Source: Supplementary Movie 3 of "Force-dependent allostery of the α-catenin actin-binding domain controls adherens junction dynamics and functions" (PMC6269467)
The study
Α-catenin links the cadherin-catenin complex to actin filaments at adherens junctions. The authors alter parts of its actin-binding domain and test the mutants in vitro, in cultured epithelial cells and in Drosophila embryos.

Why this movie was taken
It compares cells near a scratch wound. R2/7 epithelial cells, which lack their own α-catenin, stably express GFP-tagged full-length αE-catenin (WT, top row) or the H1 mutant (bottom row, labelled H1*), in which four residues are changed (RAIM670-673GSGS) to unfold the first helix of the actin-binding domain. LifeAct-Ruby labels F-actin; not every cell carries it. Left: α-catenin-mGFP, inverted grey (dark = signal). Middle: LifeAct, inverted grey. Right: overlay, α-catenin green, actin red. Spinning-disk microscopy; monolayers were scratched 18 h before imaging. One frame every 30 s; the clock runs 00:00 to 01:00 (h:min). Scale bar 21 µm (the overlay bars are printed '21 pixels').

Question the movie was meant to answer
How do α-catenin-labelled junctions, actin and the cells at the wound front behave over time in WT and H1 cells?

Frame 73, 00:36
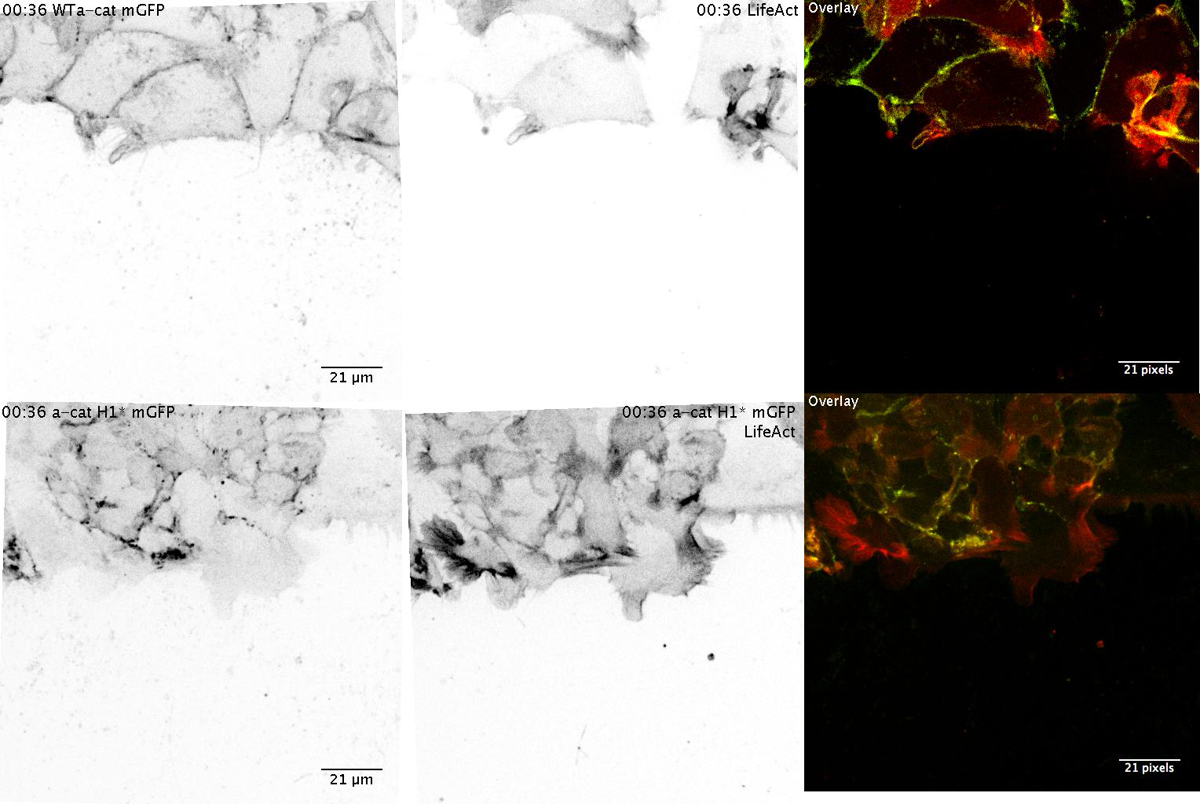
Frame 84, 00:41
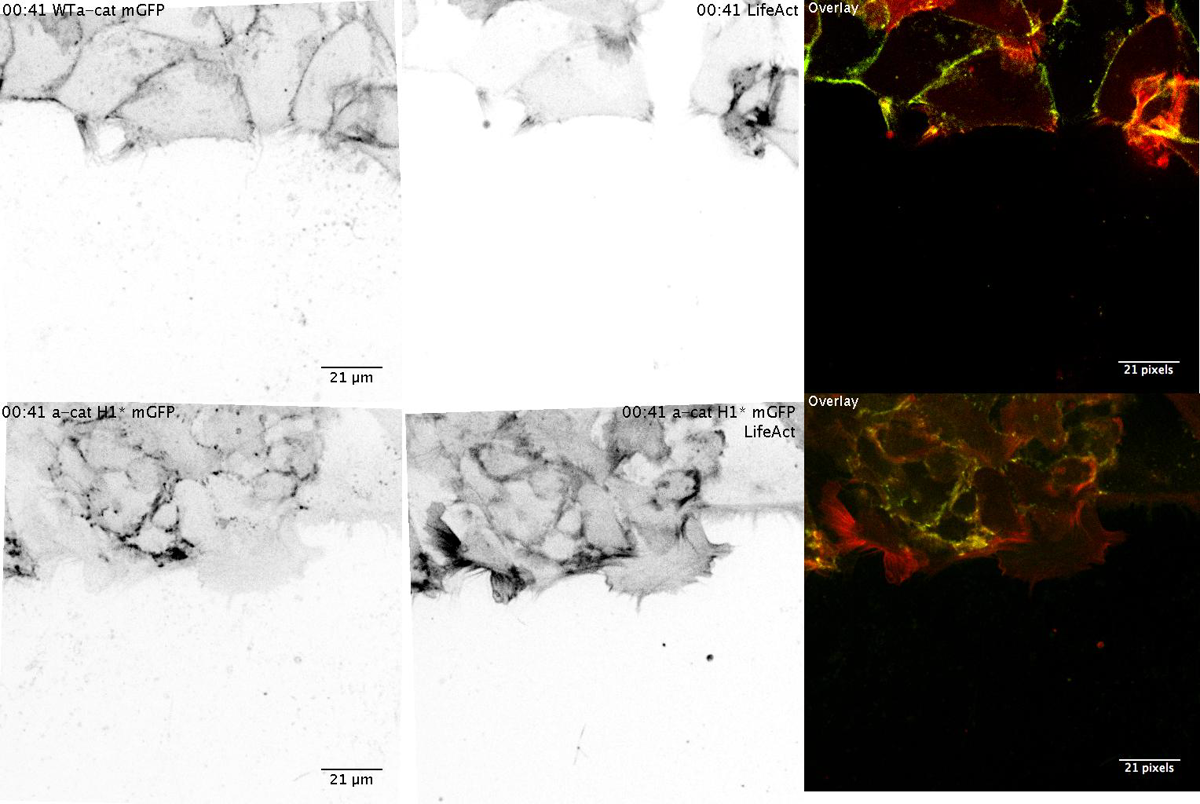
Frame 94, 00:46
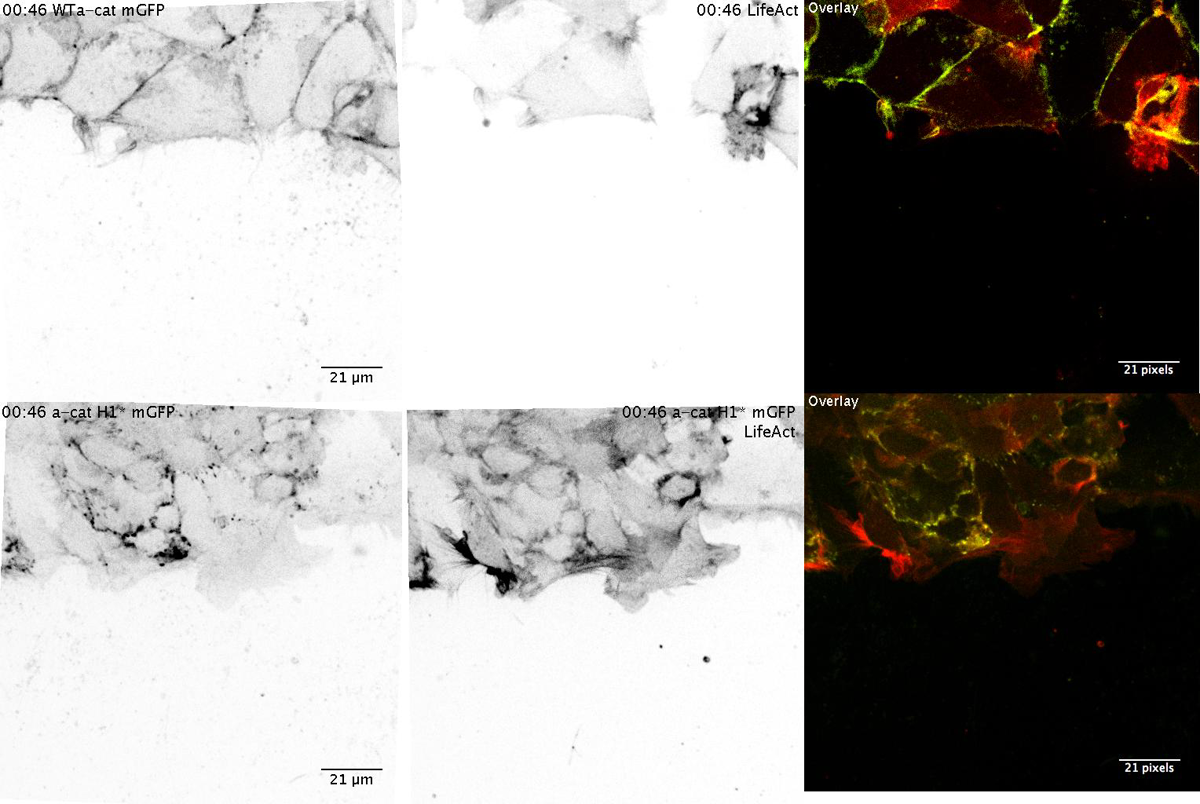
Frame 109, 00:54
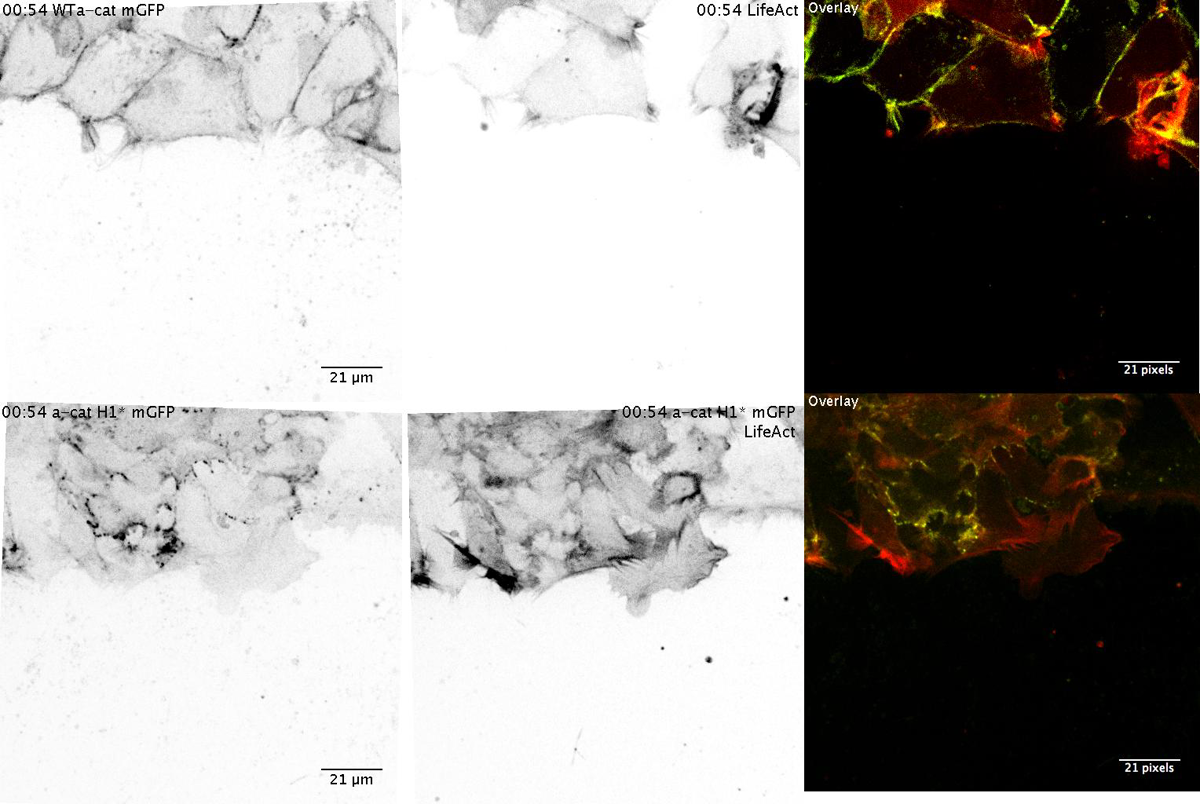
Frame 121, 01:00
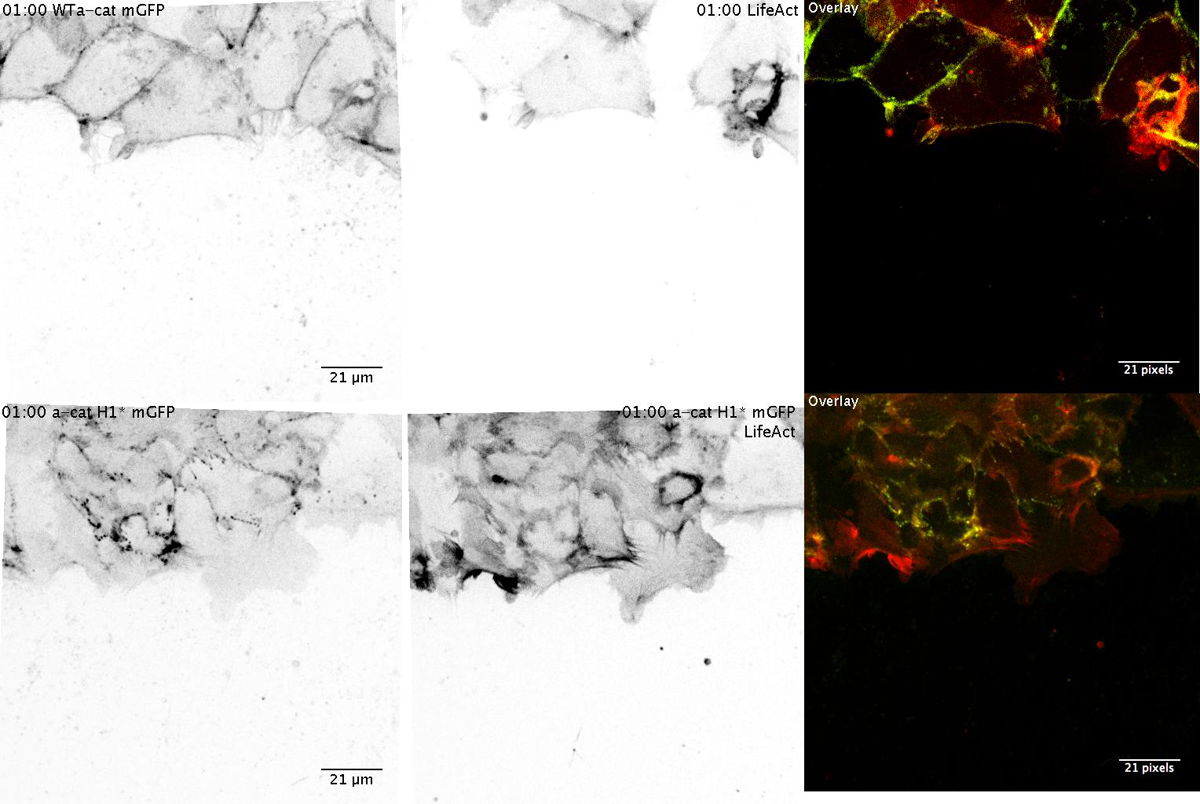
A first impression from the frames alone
A partial F-actin arc closes into a stable cell-scale ring that does not shrink or travel. Seen: a dense curved F-actin band at this place becomes a closed, uneven ring by about 00:46. It then keeps roughly the same place and size to 01:00 while nearby protrusions turn over in minutes. It carries far more F-actin than nearby H1 borders, with no comparably strong α-catenin outline. Known: circular dorsal ruffles usually expand or collapse within minutes, whereas extrusion or purse-string rings contract. This structure does neither clearly. Inference: it may be a stalled contractile ring around a small or extruding cell, an apical actin belt, or the rim of a neighbour-free opening. A stalled ring would be interesting for a mutant expected to alter junction-actin coupling, but there is one example.

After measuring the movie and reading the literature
Actin thickens around one small cell's outline
In one cell of one movie, a small epithelial cell near a wound builds a dense actin band around its existing outline in about eight minutes, its outlined area falls by roughly a fifth to a quarter, and it then holds that size for the last 13 minutes filmed.

This rests on one cell in one H1 field. The tests that would settle its meaning (myosin, laser cutting, z-stacks, nuclear and caspase labels, matched wild-type cells) cannot be run on this movie, so cause and mechanism are untested.

What is seen: beside the flanking gap, a dense actin patch sits at one corner of a small cell from the first frame. Between about 00:39 and 00:47 actin builds up along the right side, then the upper right, then the left and top, until the whole border is lined. The closed fraction of the contour goes from 0.73 to 0.99 and mean LifeAct on it from 143 to 181 display units. The rest of the field does not brighten and focus is steady.

The first description needs four changes. The outline is not new; both channels show it from about frame 54, clearly by frame 70. α-catenin does mark it, strongly on the right and upper right, moderately on top, weakly on the bottom and left. It did shrink: by about a fifth to a quarter in the tracker and in separate LifeAct and α-catenin segmentations, and the outer edge fell 22% at constant band width, so inward thickening is not the reason. And its pattern is no more lasting than the front lamella's (0.79 against 0.81), only more than the left protrusions' (0.61). After closure, area and position hold for 13 minutes.

The simplest reading is a small cell reinforcing the actin at its own border, constricting modestly, then pausing. The interior is full of LifeAct signal (about 60, against 3 on bare substrate), so it is not a hole, and it stays on a cell border, so it is not a dorsal ruffle. An unfinished extrusion, or a cell becoming taller within one optical plane, is not excluded. Whether the actin lies in this cell or its neighbours is unresolved. 'Stalled' is not earned, because the movie ends.

The paper uses the movie for disorganised junctions and tugging; Figure 3 and Supplementary Figure 9 show no such ring. Supplementary Figure 8b shows ordinary border actin in H1 and compact actin rings in other variants, which weakens any H1-specific story. Rings that tighten around single cells are well known (PMC6224566; PMC7810754; PMC12848307). I rate this a new case of a known kind, of low interest.

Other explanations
(a) Neighbours' purse-string around an extruding or dying cell, unfinished when the movie stops (about 15%). For: small cell, ring, shrinkage of inner and outer edge. Against: no blebbing or fragmentation seen, area flat for 13 min, cell still there at the end. Test not possible: caspase, longer movie. (b) The cell rounds or rises, including early mitotic rounding, and the optical section shows its cortex as a ring (about 12%; may coexist). For: one plane; outer edge shrinks. Against: sector-by-sector assembly over about 8 min, steady field sharpness, thin α-catenin lines still in plane. Test not possible: z-stack, nuclear label. (c) Circular dorsal ruffle (about 2%). Against: on an existing border, and neither expands nor collapses. (d) Rim of an opening (<1%). Against: interior LifeAct 58-64 against 3 for bare substrate. (e) Display, drift or frame artefact (<2%). Against: no repeated frames (differences 3.7-4.5), no global brightening, stable centroid. (f) H1-specific stalling: no support. n=1, no matched WT; and Supplementary Fig. 8b shows ring-like actin around compact cells in panels of other variants and parental R2/7 cells (fixed, not wounded), which speaks against needing H1.

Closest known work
Nearest, opened: PMC6224566 - a ring assembles at a vSrc cell's own junctions and constricts until the cell leaves (zebrafish). Same: ring at a single cell's border, shrinking outline. Differs: oncogene, completes. PMC7810754 (opened) - rings and discontinuous actomyosin cables at extrusion sites, by neighbours and, in its introduction, by the extruding cell; α-catenin knockdown favours lamellipodia. Differs: known apoptosis, ends in closure. PMC12848307 (opened) - circumferential actin bundles contract endothelial cells without expelling them. Same: belt plus smaller cell. Differs: vessels, days. PMC12402239 (opened) - junction maturation toward cortical actin with an actin-binding-domain switch in α-catenin; keratinocytes, no single-cell ring. PMC10511042 and PMC11744050 (opened): no match in the passages read. PMC6269467 (source, opened): same movie, ring not mentioned. PMC7809799 and PMC11335210: abstracts only, circumferential rings. LEFT AS NEW: only that one H1 wound-edge cell does this and pauses at about three quarters of its starting area for 13 min. Ten title-and-abstract searches; absence is not proof.

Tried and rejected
Threshold lumen area leaked to the box edge before about frame 100. Debris drift correction: the debris wandered about 7 pixels unlike the ring, so raw centroids were used. First registration script crashed; the working one gave (-2 to +1, 1 to 5) pixels near the ring and 5-6 pixels in y in the left field at low correlation, so inside/outside claims were dropped. My earlier worry that shrinkage was inward thickening was tested and did not hold. WT: one bright complex with a long-lasting α-catenin ring but patchy, saturated LifeAct; not a matched control. Movie 4 H1: bright rounded clumps near the front, no actin label, not counted.

